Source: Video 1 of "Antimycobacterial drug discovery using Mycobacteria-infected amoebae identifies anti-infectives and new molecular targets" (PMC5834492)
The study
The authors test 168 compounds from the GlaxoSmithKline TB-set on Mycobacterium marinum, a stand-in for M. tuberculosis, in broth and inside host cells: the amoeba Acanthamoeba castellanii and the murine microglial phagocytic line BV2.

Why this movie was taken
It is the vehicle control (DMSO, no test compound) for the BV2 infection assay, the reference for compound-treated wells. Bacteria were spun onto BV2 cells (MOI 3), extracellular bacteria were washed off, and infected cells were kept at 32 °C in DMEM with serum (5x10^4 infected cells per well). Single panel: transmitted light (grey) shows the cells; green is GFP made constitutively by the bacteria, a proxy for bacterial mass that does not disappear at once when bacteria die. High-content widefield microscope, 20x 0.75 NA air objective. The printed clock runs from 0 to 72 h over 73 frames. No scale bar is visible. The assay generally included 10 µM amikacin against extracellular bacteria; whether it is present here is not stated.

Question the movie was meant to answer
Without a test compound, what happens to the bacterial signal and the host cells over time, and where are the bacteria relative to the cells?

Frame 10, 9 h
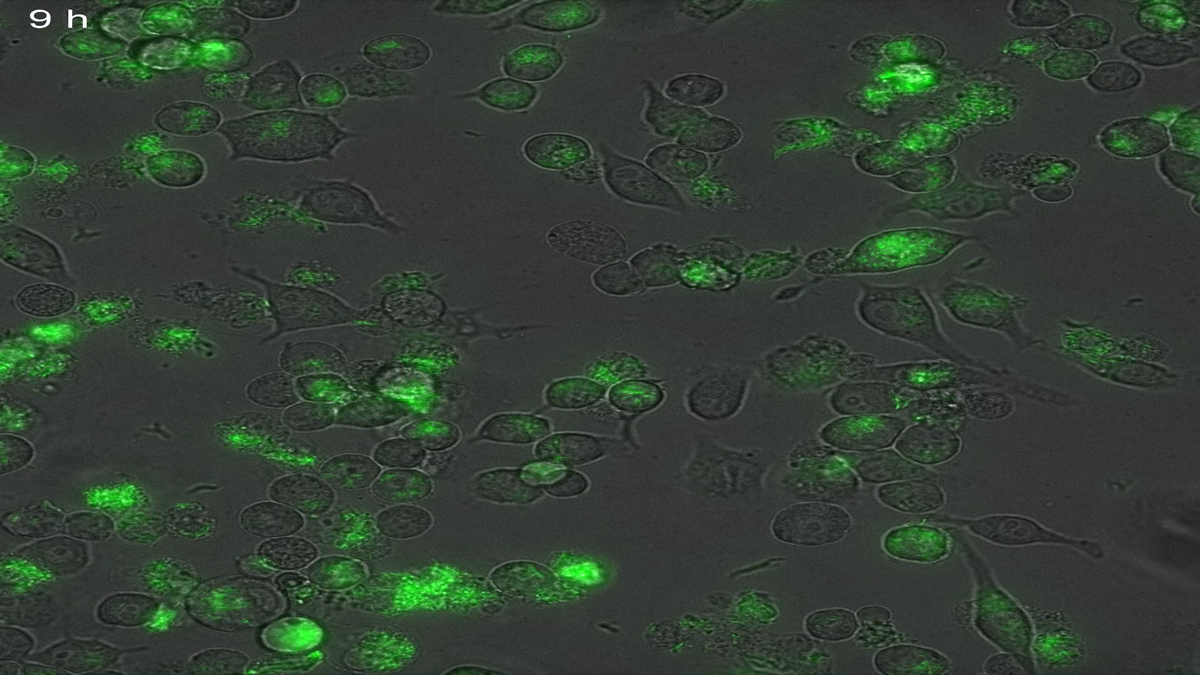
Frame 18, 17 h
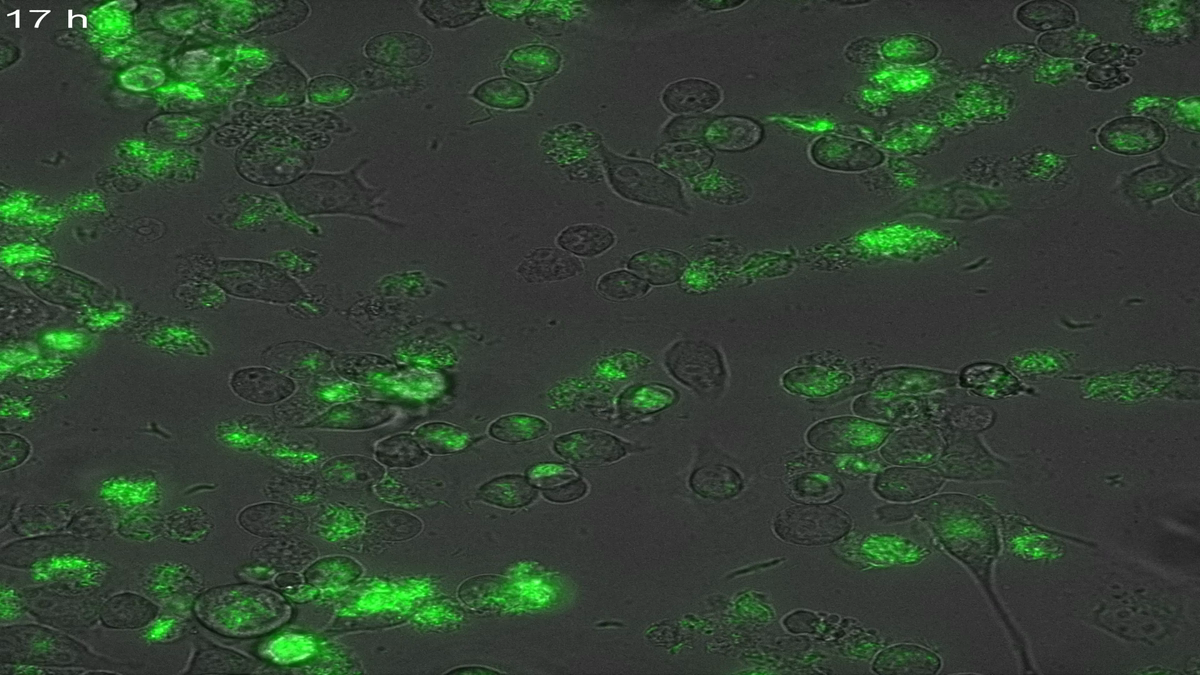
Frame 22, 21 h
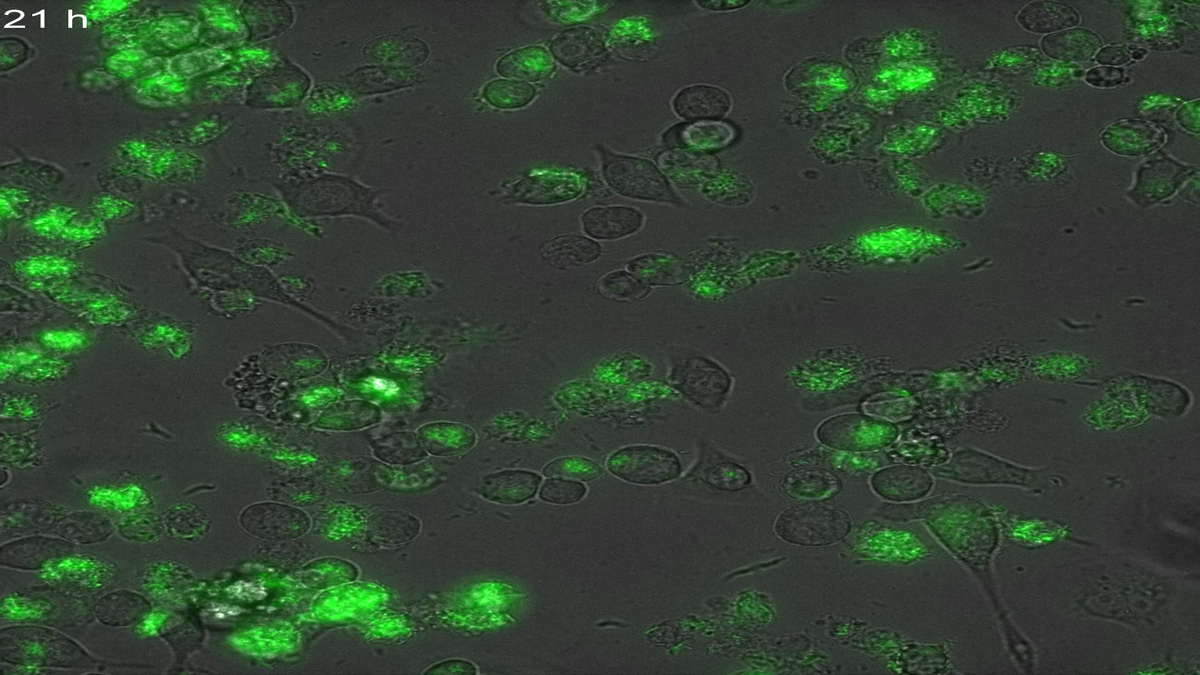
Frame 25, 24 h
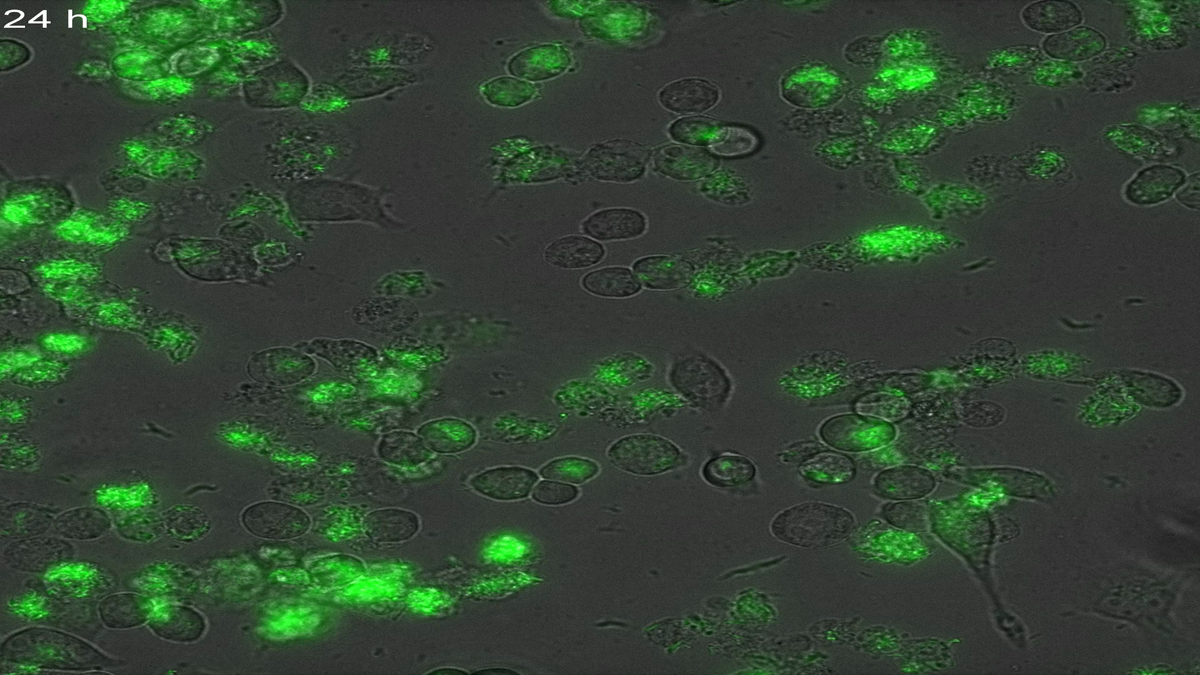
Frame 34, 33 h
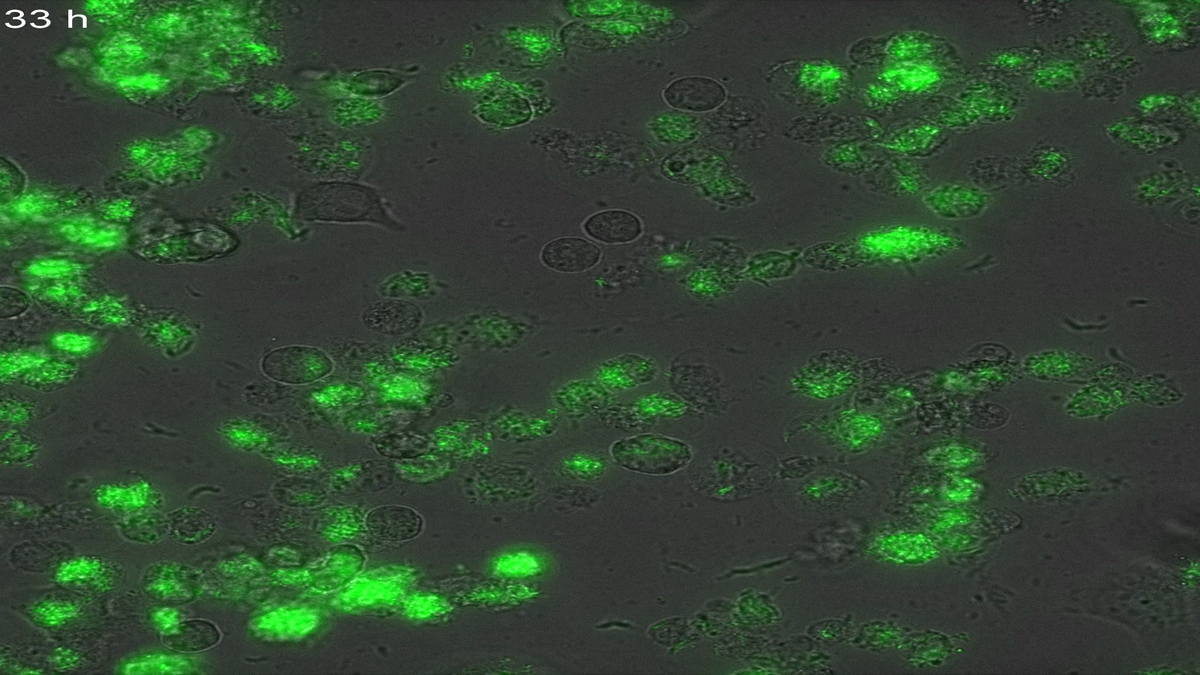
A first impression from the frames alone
A cell that blebs like a dying cell at 8-10 h is followed at the same spot by smooth rounded cells that last about 20 h more. Seen: a weakly labelled cell is round at 6 h, granular at 8 h and strongly blebbed at 10 h. At 12 h compact rounded bodies stand at the same spot, and dim rounded neighbours stay there until they break down one by one between about 30 and 35 h. The notes treated the first event as damage and the later ones as separate deaths. Inference: the cell may have recovered from blebbing, divided (cortical blebbing can accompany cytokinesis), been replaced by incoming cells, or been dead since 10 h with its membrane failing only a day later. If blebbing is reversible, scoring death from outline is unsafe. If these bodies are long-lived corpses, the late 'bystander deaths' are mis-timed. Identity across 10-12 h is not proven at this sampling.

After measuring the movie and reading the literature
Bubbling cell was dividing in two, not dying
One cell that briefly looks as if it is dying in an infection movie is best explained as splitting into two daughters, which last about another day before they break down.

The question was whether one microglial cell that seems to die at 8-10 h recovered, was replaced, lingered as a corpse, or divided. The decisive tests, a nuclear label and finer sampling, do not exist for this movie, and the furrow was not caught. On shape, number and size, division is much the best reading (about 92%).

Seen, in 1 of 1 event: the cell is tailed at 4-5 h, round from 6 h, granular and oval at 9 h and boiling with blebs at 10 h. One hour later two lobed, touching bodies stand there, and they become two smooth round cells. Each is 0.56-0.59 of the mother's area, where an equal split of a sphere predicts 0.63. Both later move and one grows a pointed end. Drift is at most 2.2 px. The volume proxy is a little short, at 0.87.

A second cell in this movie, full of bacteria, follows the same steps at 1-5 h. Its daughters are equal in size and their summed green is close to the mother's, shared about 69:31. So the main movie gives 2 measured cases. No other movie confirms it: in Video 3 one cell looks similar, but outline fits did not show halves, and Video 2 is too jumpy.

The first reader's caution is partly right. Interior texture at the blebbed frame overlaps between cells that divided (about 20-22) and neighbours that broke down (21.3 and 14.8), so one hourly still is not enough. Rim contrast gives a clean end for the upper daughter (29 at 33 h, 9 at 34 h), but the lower daughter overlaps lysed values in 2 of 22 frames. Its end at 35 h rests mainly on the pictures. For these two cells there is no sign that the deaths are mis-timed; that cannot be extended to the field.

Untested: why rounding lasts about 4 h, and what kills the daughters.

In the passages read, the paper cites the movie for bacterial load and lack of escape and does not mention division. Its Fig 6 cartoon shows hosts dividing and sharing bacteria only in the reduced- and no-growth columns; here 1 infected vehicle-control cell appears to do so. Supplement images could not be opened. Blebbing of dividing cells is established, as is passing microbes to daughters, for Cryptococcus. The finding is ordinary cell division, useful as a warning when scoring death from single hourly outlines.

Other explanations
Percentages are my judgement.
- Replacement by incoming cells (about 3%): needs the blebbed cell to vanish and two equal, touching, smaller cells to arrive within 1 h. In the crops viewed the surroundings are empty and neighbours are accounted for by eye; not a formal census.
- Recovery of one blebbing cell (about 1%): one body goes in, two come out.
- Dead since 10 h, membrane failing a day later (about 2%): both move at frames 19-20, the upper with a pointed end, and the upper keeps its rim to frame 34. The lower daughter's rim overlaps lysed values in 2 of 22 frames, so this is weaker for it.
- Large apoptotic fragments (about 2%): near-equal halves that round up and persist 23-24 h argue against.
- Imaging artefact (under 1%): drift at most 2.2 px and neighbours sharp at frame 11.

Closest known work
Nearest, opened: PMC8065111. It reports blebs at the poles of dividing HeLa cells in anaphase by phase-contrast time-lapse. Same event type; differs in cell type and no infection, and blebs there are described as small. 
PMC2535564 (opened): macrophage-like cells divide with Cryptococcus or beads and cargo goes to one or both daughters. Same as the second event here; differs in microbe and host.
PMC5319838 (opened): live imaging of M. tuberculosis macrophage death with uninfected bystanders tracked; bears only on the late deaths.
PMC3430961 (not opened): Candida blocks macrophage division. PMC10551030 (not opened): annotated label-free cell-cycle movies.
Left as new: only that it is seen in BV2 cells in an M. marinum culture; no search result showed this. That is a small extension of known behaviour.

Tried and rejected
Texture segmentation with watershed merged touching cells; its areas were discarded. Outline fits on the lobed body at frame 12 (961 px²) and the spread cell at 20 (1710 px²) were not used for size; the lower-daughter fit at frame 22 (830 px²) is a failed fit. I first claimed rim contrast separates intact from lysed cells; every-frame tracking showed overlap for the lower daughter, and the mother reads 10.3 at frame 10, and intact neighbours dip to 14.8 and 18.2 while a lysing one reads 20.4. The claim is kept only for the upper daughter. Peak interior texture does not separate the two fates: dividing 20.9-22.5 and 19.5, neighbours breaking down 21.3 and 14.8, daughters' own ends only about 9 and 11. The Video 3 case was downgraded after the fits failed. A Video 2 cell blebbing at frame 57 was not counted. One cell rounds for hours (frames 24-31) and breaks down without dividing, so rounding alone is not division.

